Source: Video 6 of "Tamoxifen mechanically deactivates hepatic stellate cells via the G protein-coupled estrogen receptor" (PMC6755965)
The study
The authors treat primary, culture-activated human hepatic stellate cells with tamoxifen and other ligands of estrogen receptors, including the G protein-coupled receptor GPER, and test mechanical behaviour of the cells such as force generation, stiffness sensing and migration.

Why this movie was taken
It is the 72 h tamoxifen condition (5 µM, 4-hydroxytamoxifen, medium without phenol red) of a durotaxis assay, i.e. a test for movement directed by substrate stiffness. Companion movies show 72 h control, the GPER agonist G1, and tamoxifen with GPER siRNA. Cells sit on a polyacrylamide gel of dual rigidity. Single greyscale panel, apparently transmitted light, with no fluorescent marker. The bar below the image marks soft at the right and stiff at the left, its arrow pointing towards stiff. The printed clock runs from 00:00 to 06:00, read here as hours:minutes; 25 frames, so about 15 min apart. No scale bar is shown.

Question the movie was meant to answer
How do the treated cells behave on the stiffness gradient over time, and do they change position relative to the soft and stiff sides?

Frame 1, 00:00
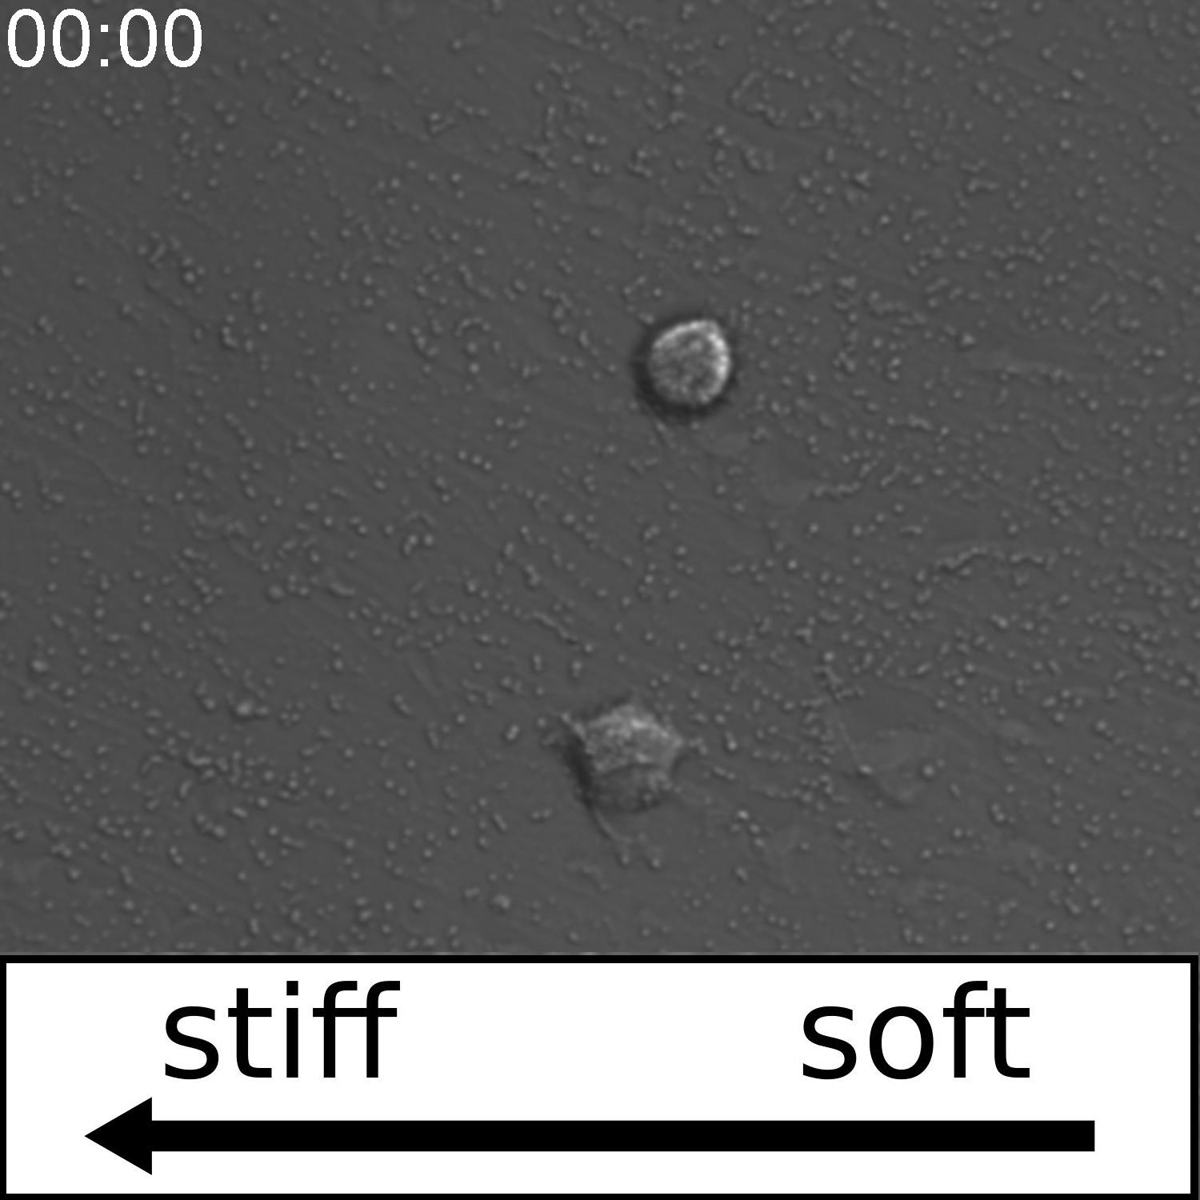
Activated hepatic stellate cells are the contractile, matrix-depositing myofibroblasts of the injured liver. They test stiffness by pulling: integrins grip matrix ligand, actomyosin loads those adhesions, and on stiff substrate the load builds quickly enough for talin to unfold, recruit vinculin and strengthen the grip. In other mesenchymal cells, protrusions over stiffer ground are stabilised and the cell drifts that way, which is durotaxis. That requires RhoA-driven myosin contraction, and tamoxifen can act as an agonist of GPER, a receptor that could feed into this pathway. The assay therefore asks whether cells exposed to tamoxifen for 72 h still read the gradient.

At the start, two distinct cells sit near the middle of the field, and neither is well spread. The upper one is round and tall with no clear protrusion, so it probably has little adhesion; it could be newly attached, detaching, entering mitosis or dying, and one frame cannot separate these. The lower cell is anchored: its outline is drawn into corners with concave edges between them, as expected when cortical tension pulls between a few adhesion sites. Its short processes point in several directions, including stiffward, so it shows no clear polarity yet. Movement cannot be judged from this frame.

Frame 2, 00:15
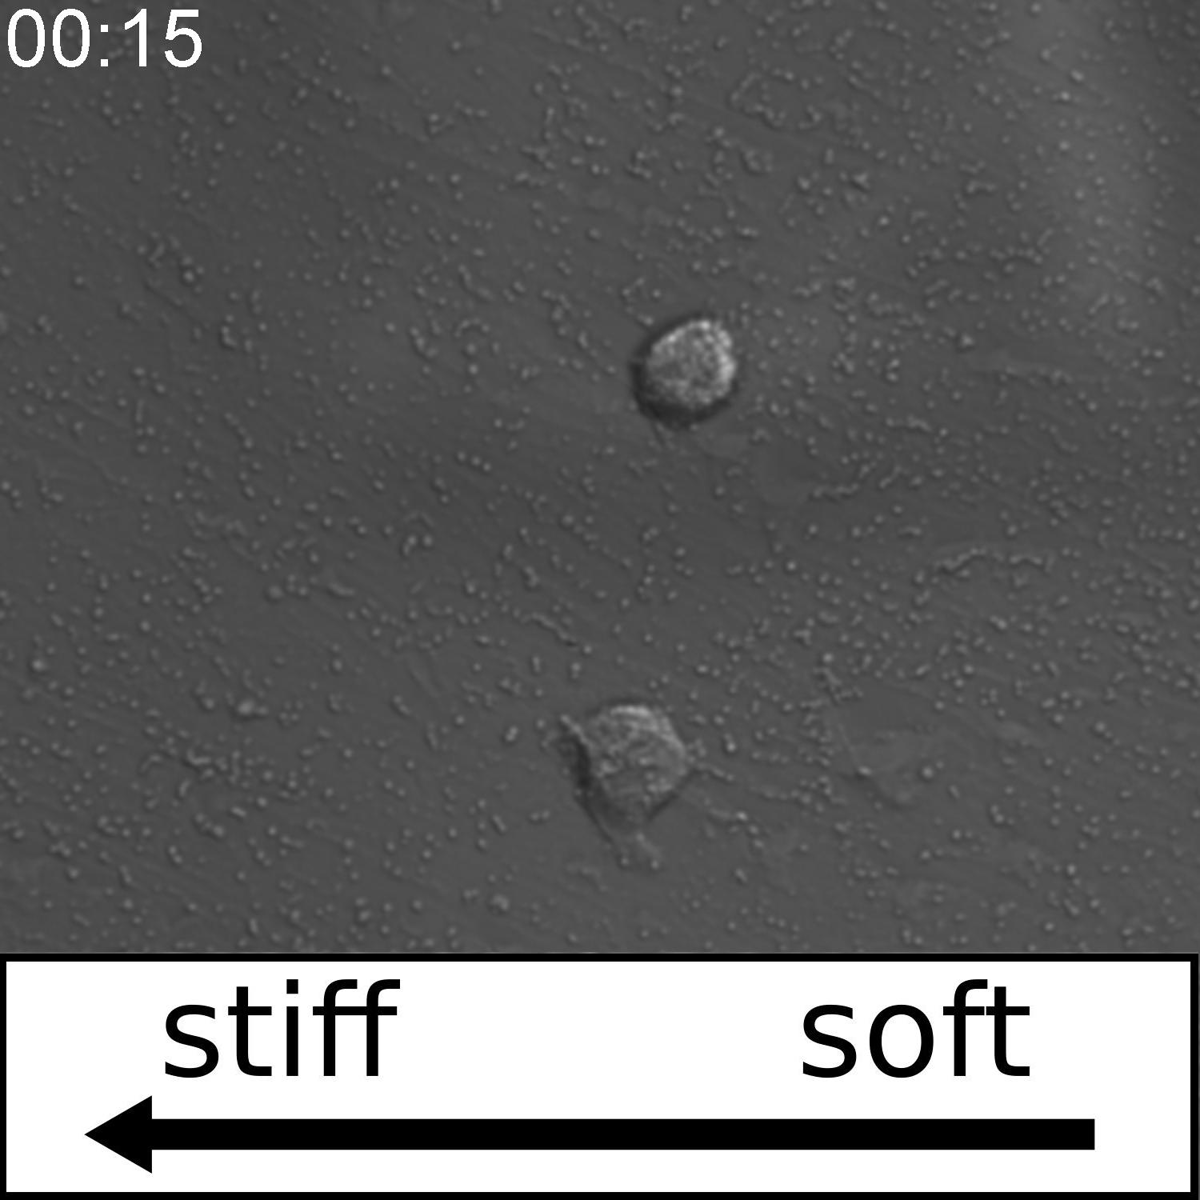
Both cells remodel their edges over these 15 minutes, but neither travels. The lower cell fills in the concave edges between its anchors: its corner toward the stiff side and its corner toward the soft side stay put, while the margin between them bulges outward and the thin process at its lower end becomes a broader, tapering extension. Two processes could do this. Actin-driven protrusion could be advancing membrane between fixed adhesions, or cortical tension between those adhesions could have eased. The outline alone does not separate them, and the growth is not biased toward stiff.

The upper cell remains rounded, but its profile is slightly larger and less circular, with a more granular surface. That suggests an active cortex, perhaps the start of flattening; there is no division furrow or obvious blebbing to favour mitosis or death. The surface texture around both cells stays in place, so it serves as a fixed reference, and against it there is no durotactic step yet.

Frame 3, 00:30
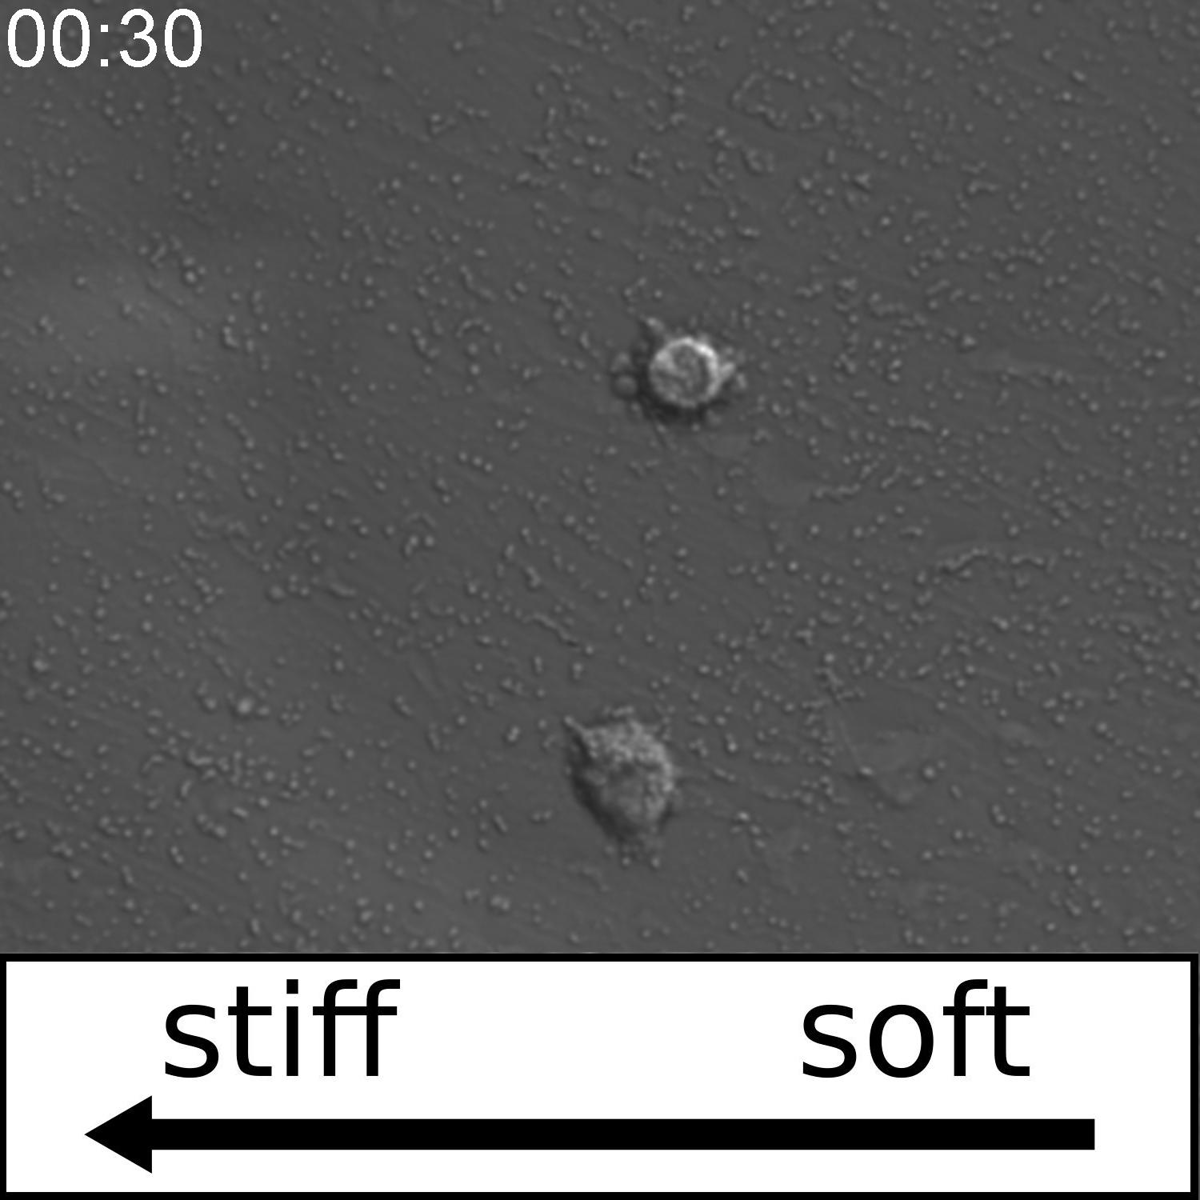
The upper cell abruptly tightens: its body loses roughly a quarter of its width in 15 minutes, so any flattening begun in the last interval is reversed. Small rounded knobs now stand around its former margin, toward both the stiff and the soft side, and a short spike runs out from its upper, stiff-facing edge. Some knobs lie a little beyond the old outline, which favours blebs. In other cells, blebs form when cortical actomyosin pressure pushes membrane off a weakened or torn cortex [PMC3989058], so this cell probably still generates contractile force but has little adhesion to transmit it to the gel. Membrane left tethered as the body drew in would look similar, and would suit the spike. Early apoptosis also fits; there is no furrow to favour division. Whether the knobs change place or stay on the gel will help.

The lower cell pulls in its soft-facing corner and its upper bulge while its stiff-facing corner holds, and its lower part fills out. Its mass therefore shifts mainly across the gradient, by about a seventh of its width, and hardly at all toward stiff. Its surface becomes coarser and its edge knobbly. No protrusion advances over stiffer gel.

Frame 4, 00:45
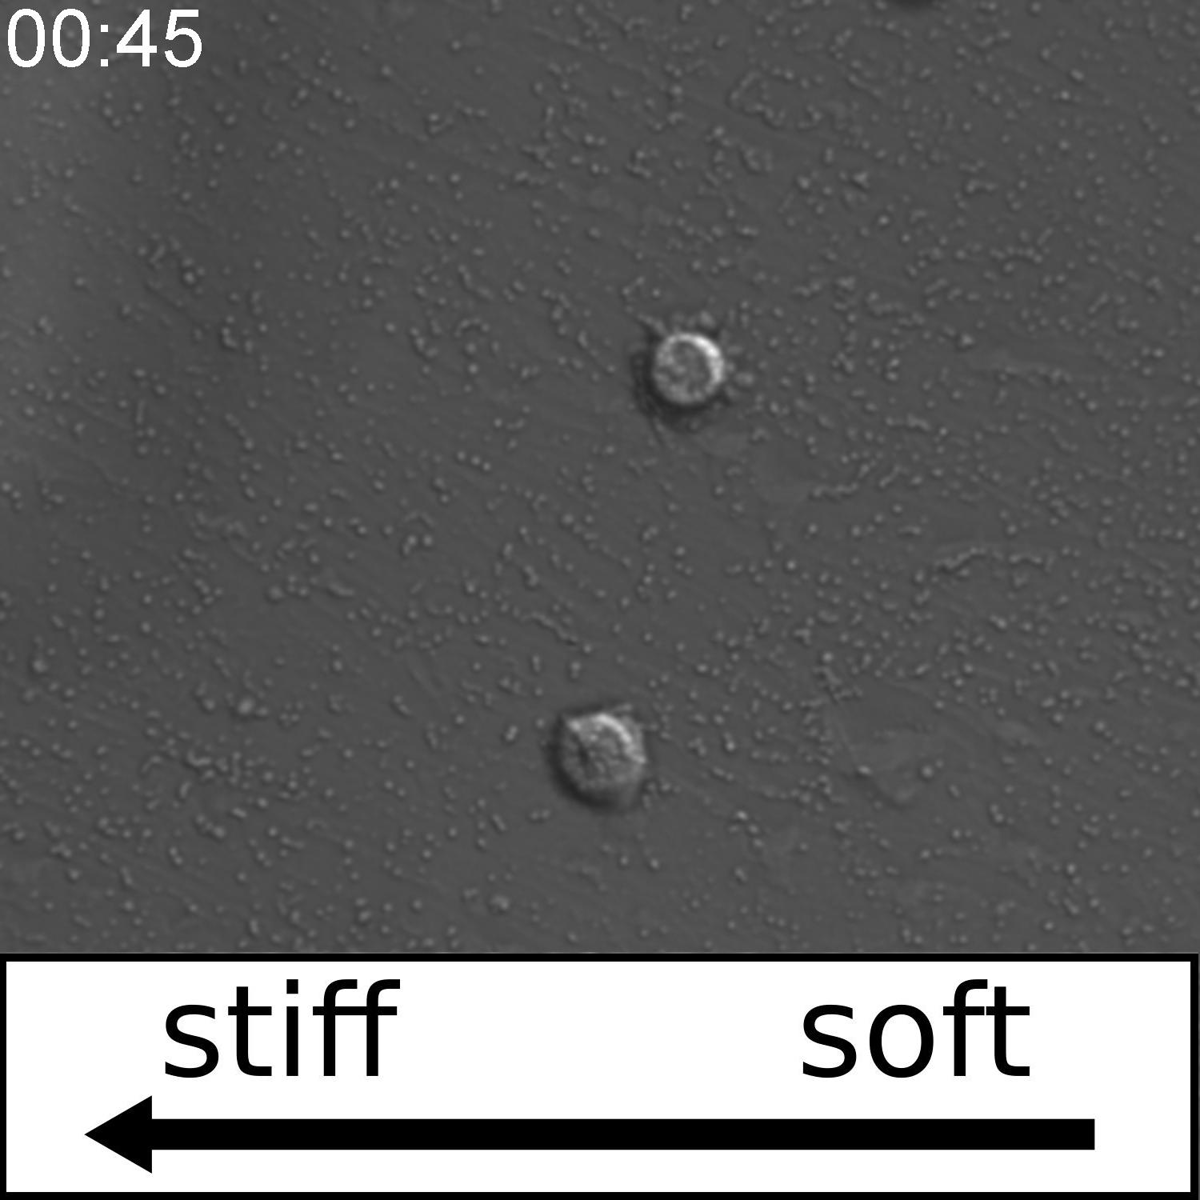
The lower cell is letting go of the gel. Its tapering lower extension and soft-facing edge have pulled in, leaving a compact, taller, nearly round body with one small point still at its stiff-facing upper corner. Once adhesions fail faster than they are rebuilt, cortical actomyosin tension has little to pull against and rounds the cell up, probably around whatever anchor remains. The cell's centre shifts stiffward by roughly a fifth of its width. Retraction on the soft side does part of this, but below the anchor the stiff-facing flank also bulges outward past its old margin by a similar distance, although shading around a taller cell may exaggerate this. The bulge is smooth and rounded, as expected if cytoplasm is squeezed over the anchor during rounding; it does not look like a thin lamella gripping new gel, so it is weak evidence for durotaxis. Mitotic rounding would look similar, but there is no furrow to support it.

The upper cell stays in place and has lost the large knobs on its stiff-facing side, while small knobs persist on its soft-facing and upper margins and its spike remains. If those knobs were blebs that retracted, its cortex can still reassemble actin and contract, which weakens the case for terminal break-up; shedding cannot be excluded at this interval.

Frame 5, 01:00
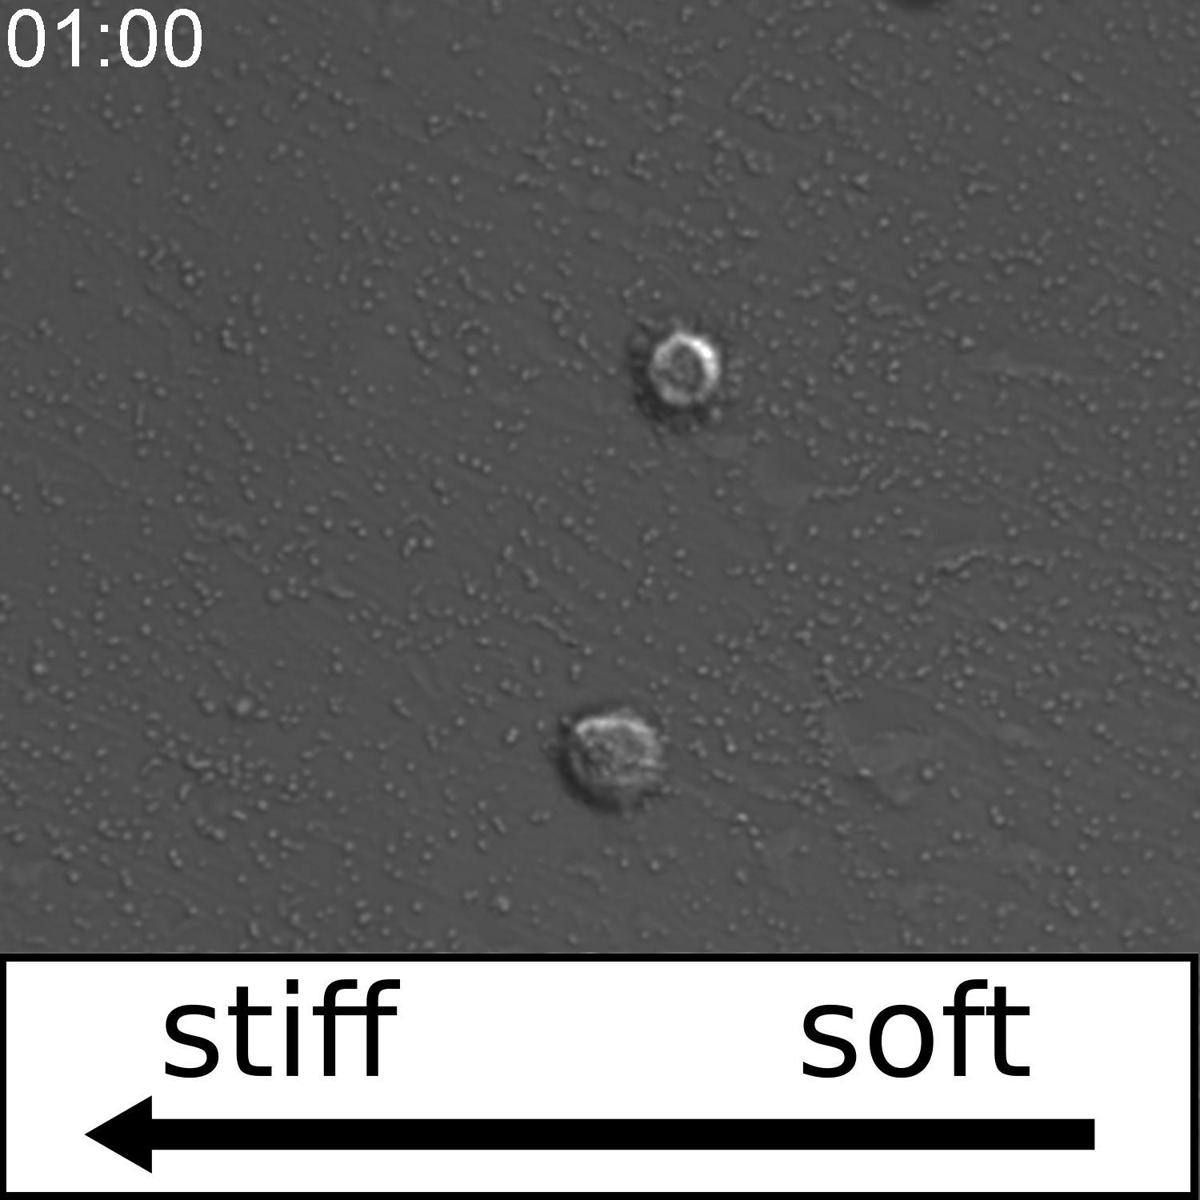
The lower cell has not detached: it widens again, and mostly toward the soft side. Its soft-facing margin moves outward while its stiff-facing margin roughly holds or pulls in slightly, and the single pointed corner gives way to a broader, flatter upper edge with an irregular outline. The cell therefore still has enough grip, or enough cortical pressure, to push its edge out. A short actin-driven protrusion or a broad bleb would both fit, and the outline cannot separate them. This reverses part of the earlier stiffward shift, so that shift now looks like shape fluctuation about weak anchors rather than the start of durotaxis.

The upper cell stays round and essentially in place. The knobs on its soft-facing side are now much less distinct, while a fine fringe remains along its stiff-facing and lower margins. Its surface activity thus changes sides without producing travel, and the body has not broken up, though death is not excluded.

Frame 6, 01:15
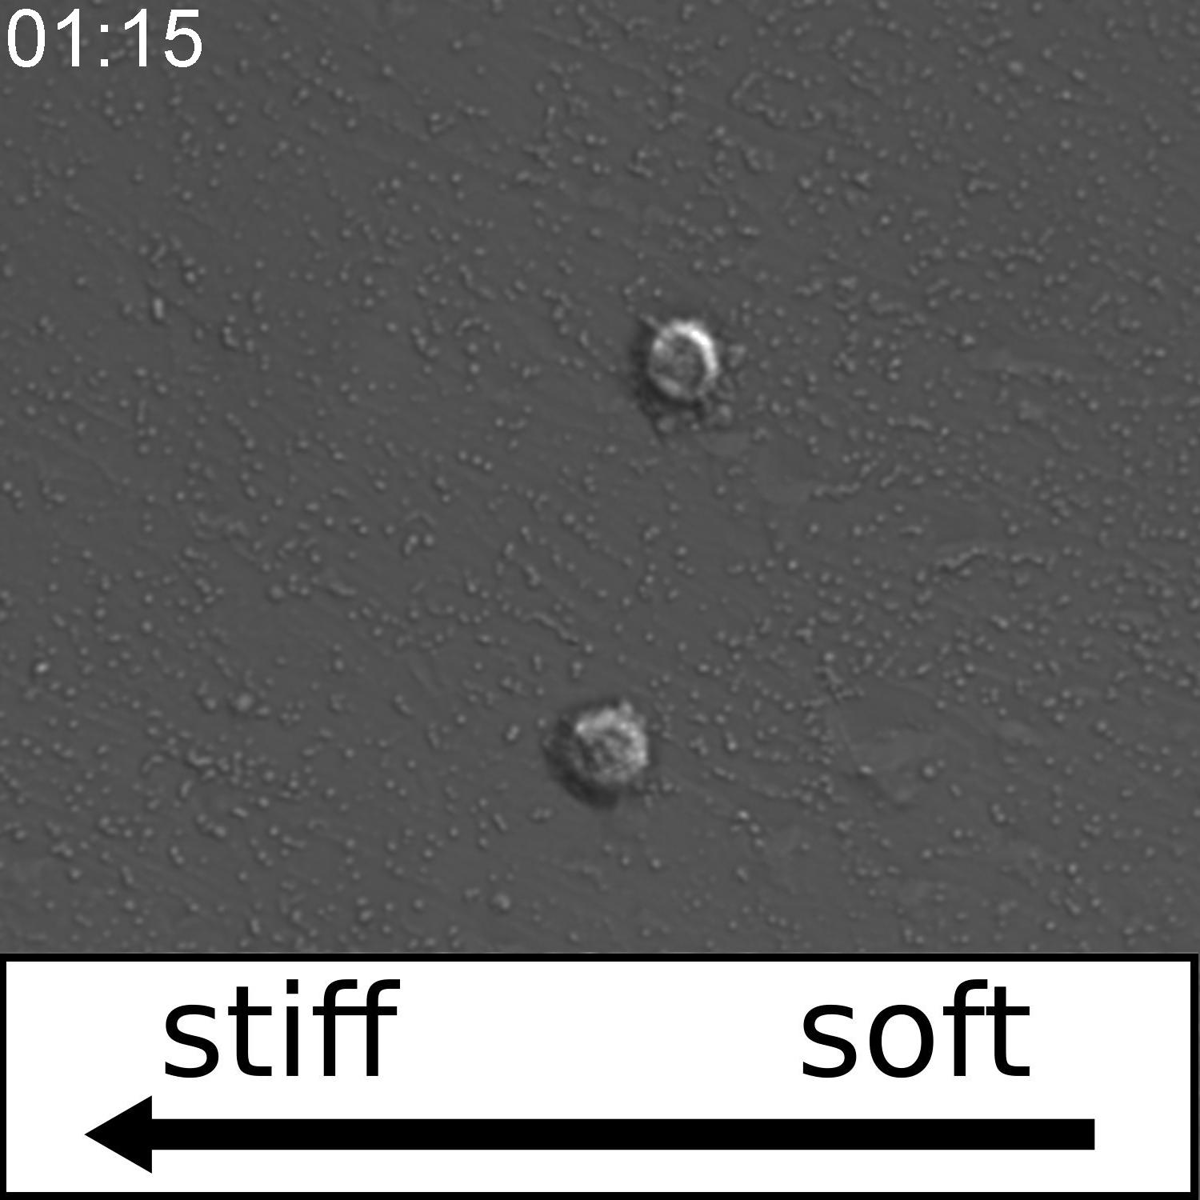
The lower cell takes back the widening it gained in the last interval. Its soft-facing margin retracts while its stiff-facing margin roughly holds, so the body is again compact and rounded, and a small knob now projects from its upper, soft-facing corner. An outward push that reverses within about 15 minutes fits an edge that was never secured by maturing adhesions: cortical tension pulls it back. The slight stiffward shift of its centre comes from this retraction, with no protrusion leading, which supports the reading of shape fluctuation about weak anchors.

The upper cell renews its surface activity. Small knobs cluster around its lower and soft-facing margins, while the main body shifts by about a tenth of its width across the gradient. The knobs could be new blebs, or membrane and fragments left behind as the body pulls in; if they stay put and separate, shedding, and possibly death, becomes more likely. The short spike on its upper, stiff-facing edge is not new: it has stood in about the same place since 00:30. A tip that stays put while the body moves is more like a retraction fibre tethered to the gel than an exploring filopodium. Neither cell has taken a durotactic step.

